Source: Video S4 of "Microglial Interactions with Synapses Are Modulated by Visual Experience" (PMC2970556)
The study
The authors use electron microscopy and two-photon imaging in living juvenile mice to examine how microglia, the brain's immune cells, relate to nearby synaptic elements in the primary visual cortex, under normal light, after days in complete darkness, and after return to light.

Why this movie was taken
It is the normal-experience example (12-h light/dark cycle), to be compared with matching movies from the other two conditions. The anaesthetised CX3CR1-GFP/Thy1-YFP mouse is imaged through thinned skull. Microglia express GFP and some cortical layer V neurons express YFP. The GFP channel is coloured red and the GFP+YFP channel green, so microglia appear yellow and neuronal elements (here axons and axon terminals) green. Single field, one depth, about 50 µm below the pial surface; one frame every 5 min, with printed clock from 0 to 25 min. No scale bar. A red arrow in the first frame marks a small structure the authors point out.

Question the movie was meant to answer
What do microglia and their processes look like under normal visual experience, and what, if anything, changes in them over about half an hour?

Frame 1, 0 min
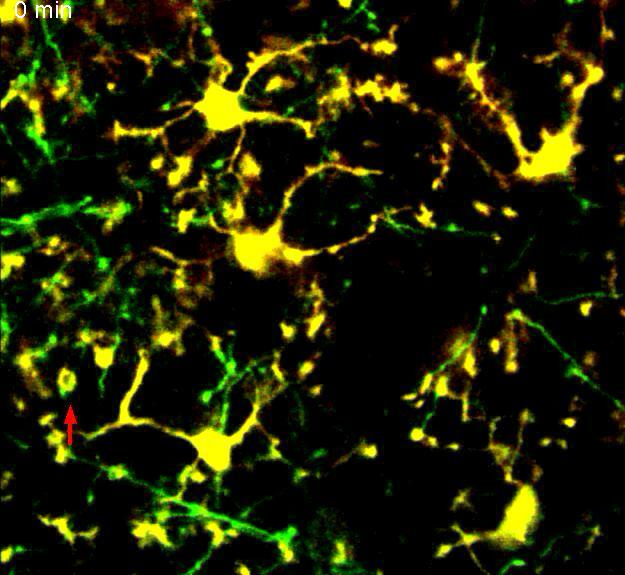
Microglia tile this upper layer of visual cortex, each cell surveying its own patch of neuropil with fine branches. In other living-cortex studies, such branches extend and retract over minutes while the cell bodies stay put. They sense purines and other signals from neurons and glia through surface receptors, and they can engulf material. The experiment asks how these processes behave around synaptic elements when vision is normal, as the baseline for darkness and re-exposure to light.

Five GFP-filled microglial somata lie in this plane, well separated, with small bodies and thin, branching, often curved arms, some ending in knobs or short forks. That is the ramified, surveying form, with no clustering or rounding up to suggest injury beneath the thinned skull. The many isolated GFP spots are probably branches crossing a single optical plane, so a tip that later vanishes may only have left focus. YFP axons and beaded terminals thread between the cells, and several microglial tips lie beside them, though light microscopy cannot prove membrane contact.

The arrowed structure, away from any soma, is a microglial ring around a dark centre. It may be a process tip curled into a phagocytic cup or holding an inclusion; its contents are not identifiable here. Motility cannot yet be judged.

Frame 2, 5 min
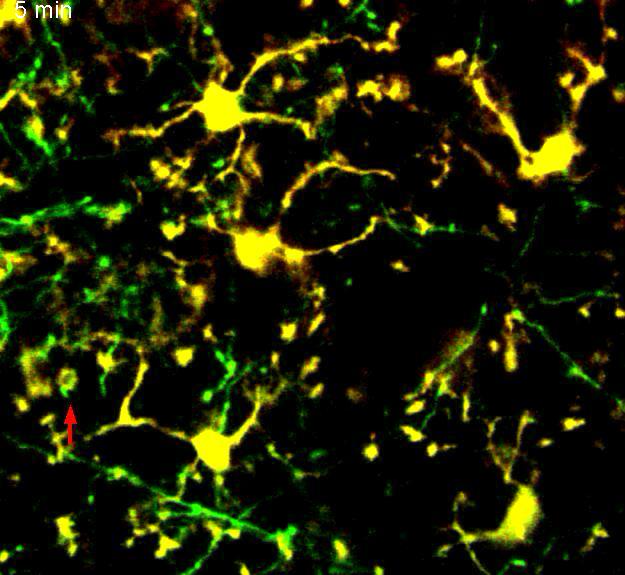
The microglia are surveying: over five minutes they remodel their fine distal branches while their cell bodies and main arms stay put. The YFP axons hold their positions, so tissue drift alone cannot explain these changes, although a tip may still leave this single plane. The central cell's arched process reaches slightly farther, while its opposite arm loses the thin forked end beside a YFP axon. The lower-left cell's upright branch, which ended bluntly, now continues into a fine arc toward neighbouring YFP elements, and nearby knobs have changed shape or regrouped. Gains and losses occur together with no common direction, unlike the convergence seen toward injury in other studies. Actin turnover probably drives this. Purines acting on P2Y12 guide processes to injury, but in visual cortex baseline motility is unchanged without that receptor [PMC4786684], so it need not be invoked here.

The arrowed ring persists beside a small YFP element, looking slightly dimmer and more open. Its survival makes a chance crossing of branches less likely and fits a stable cup or inclusion, but no uptake is visible.

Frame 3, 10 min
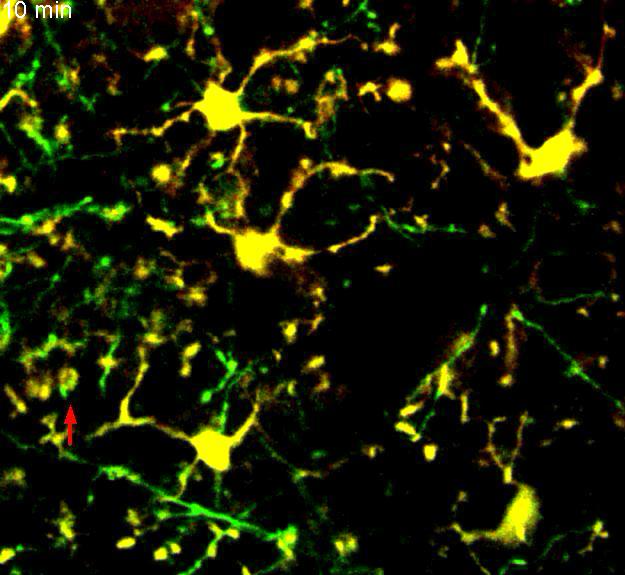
The microglia keep surveying, and this interval shows that an advance can be undone quickly. The lower-left cell's upright branch has lost most of the fine arc seen at 5 min and now ends in a short, knobby fork, while the YFP axons beside it have not moved. Retraction is the likely cause, though the arc could have tilted out of this single plane. The upper-right cell swaps a forked tip for one thin, longer extension, and a nearby cluster of fine twigs rounds into a single knob. The central cell's arch keeps its reach but gains swellings, perhaps from cytoplasm or membrane shifting along it. Somata and main arms remain fixed, so the turnover is local, probably through actin assembly and collapse at individual tips.

Appositions with neurons turn over too. A small microglial cap now sits on the compact YFP element beside the upper cell's descending branch, where there was none at 5 min. The knob on the YFP axon near the arrowed ring meanwhile shrinks to about half its 5-min area, as it had already begun to do. The ring persists, but its dark centre is less distinct. It may be closing or tilting; no YFP material is seen entering.

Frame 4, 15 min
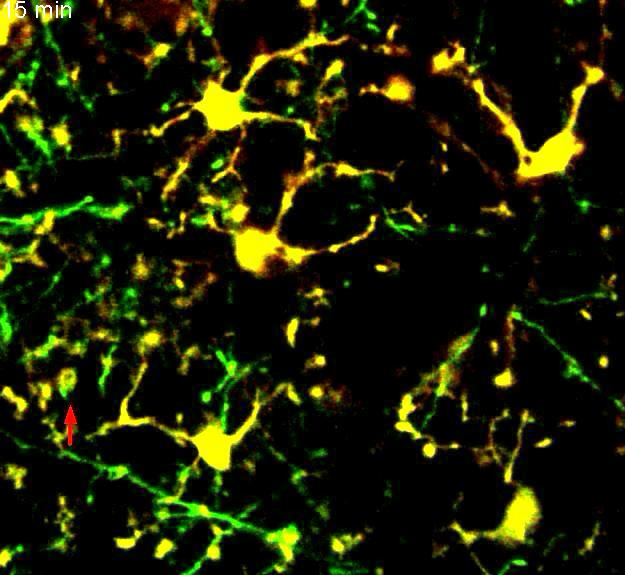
The microglia keep trading branches: tips grow in some directions and collapse in others while somata and YFP axons hold still. The lower-left cell's side branch now arches outward into a bulb where only faint wisps lay before, while its upright branch ends in a single rounded knob. The upper-right cell loses most of the thin extension gained by 10 min. Beside the central soma, looping fine processes around a YFP element give way to a compact bulb, and the upper cell's descending branch opens into a fork nearby. This probably reflects local actin-driven extension and retraction, though some pieces may have changed depth.

Contact also looks reversible: the microglial knob on the YFP axon near the arrowed ring has shrunk to little more than a trace, yet the axon remains, so withdrawal or tilting is likelier than axon loss. The ring's dark centre is clearer again, which weakens my suggestion that it was closing; no uptake of YFP material is evident.

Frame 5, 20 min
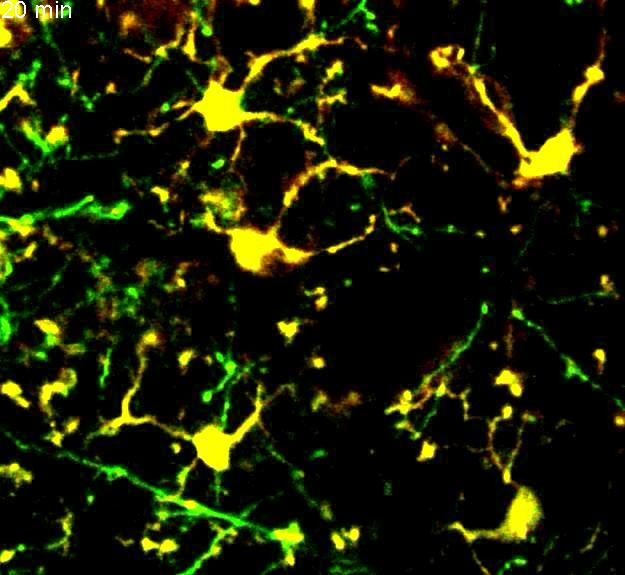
The microglia are still surveying, and the most informative change is at the ring the authors pointed out. A neighbouring microglial process, separate from the ring at 15 min, has thickened into a stout arm that meets its lower edge, while the ring's wall has dimmed. The ring may therefore be the cupped end of that process, now linked to it in the imaged plane, or a second branch may have reached it. The small YFP element beneath persists, so this is not evidence of engulfment.

Elsewhere, the lower-left cell's side-branch bulb has collapsed to a faint thread, and the bulb beside the central soma has become a diffuse veil around a YFP element. The lower-right cell keeps both prongs of its forked process, but the hooked tip of one swells into a knob, and a separate microglial knob just beyond it enlarges and gains a second lobe. The upper-right cell's forked tip curls into a loop. Such curls recur without visible uptake, so a ring alone is weak evidence for phagocytosis. Steady somata and axons argue for local, probably actin-driven remodelling, with some focal shifts possible.

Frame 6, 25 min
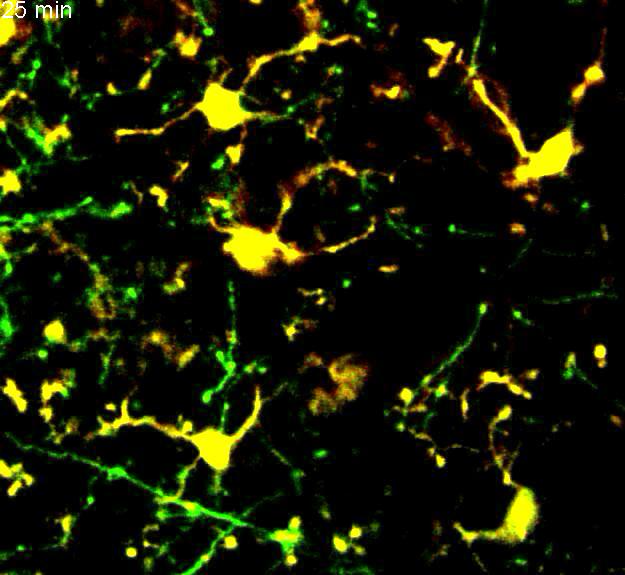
The microglia end the series still surveying, with the largest single loss so far: the shaft of the lower-left cell's upright branch, about two cell-body widths long at 20 min, is gone beyond a short stub. The rounded knob that capped it remains almost in place, so a simple withdrawal from the tip does not explain the loss. The shaft may have thinned or left the plane, or it may have retracted if the knob belongs to another process. The upper cell's right arm also shortens, while its opposite arm keeps its reach but becomes more continuous, and its descending branch now ends in a stout knob beside a YFP element. The lower-right cell keeps its knob-tipped prong and loses most of the other. Beyond that prong, a lobed microglial knob spreads into several short arms, more than doubling its span. The upper-right cell's loop opens into a blunt fork, so that curl was transient.

Between cells, a broad microglial veil, roughly as large as a soma, spreads where there were only a knob and faint wisps. It may be a flattened, lamella-like process or one entering the plane; nothing shows it engulfing YFP material. Depth matters here, because one YFP axon segment appears and another fades, with YFP elements changing most around the lower-right cell. Over 25 min, these cells keep their somata and most main arms in place while reworking their branches, without converging on any one site.

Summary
Microglia in this normally lit visual cortex divide the neuropil into separate territories. Each holds its soma and most main arms in place while reworking its finer branches, probably through local actin assembly and collapse. By 5 min the central cell's arch has lengthened while its opposite arm has lost its forked end, and the lower-left cell's upright branch has gained an arc that is mostly gone at 10 min. Tips fork, round into bulbs or curl, often reversing within one or two intervals, as the upper-right cell's loop does between 20 and 25 min. Some changes build instead: a knob beyond the lower-right cell enlarges from 15 min and spreads into short arms by 25 min. At 25 min larger branches change too: the shaft of the lower-left cell's upright branch disappears while the knob at its tip stays, the lower-right cell loses one prong of its fork, the upper cell's right arm shortens, and a broad veil appears between cells. The arrowed ring lasts through 15 min, dims beside a stout process at 20 min, and is barely recognisable at 25 min. Cells never converge on one site. YFP axons mostly stay put, though late gains and losses, strongest around the lower-right cell, suggest a slight depth shift.

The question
Under normal vision these microglia are ramified, with small somata, thin branching arms and many fine tips lying among YFP axons and terminals. Over 25 min the somata stay fixed while distal branches extend, retract and change shape, and some appositions with YFP elements come and go: a knob on one axon shrinks steadily from 0 min until almost nothing is left at 20 min, and a microglial cap sits on a YFP element only at 10 min. The movie answers this partly. The 0 min frame shows the resting form; 5, 10, 15 and 20 min show tip turnover; 25 min shows the largest losses. A single plane cannot fully separate retraction from a change of depth, and light microscopy cannot prove contact. The authors call similarly arrowed rings phagocytic cups in their z-stacks from the other two conditions, but no uptake of YFP material is visible here, and this movie alone cannot show an effect of visual experience.

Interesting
First, some appositions look stable while others turn over. The lower-left cell's descending branch meets the same YFP axon throughout, and the central cell's right arm ends near the same YFP element from 5 min. These may be adhesive or preferred sites. Confidence is moderate for persistence, low for function. Z-stacks, longer imaging and correlative electron microscopy could test it.

Second, as the shaft of the lower-left upright branch disappears at 25 min, short spurs appear along the same cell's side arm. The cell may be redistributing membrane and cytoplasm. Confidence is low, since the spurs could have entered the plane and the persisting tip knob leaves retraction itself uncertain. Volumetric imaging with membrane and actin reporters would test it.

Third, the veil at 25 min resembles a lamella, unlike the thin tips elsewhere. It may be a different contact mode, or an out-of-plane process or cell edge. Confidence is low. Faster z-stacks, with a vessel dye to check for perivascular cells, could tell.

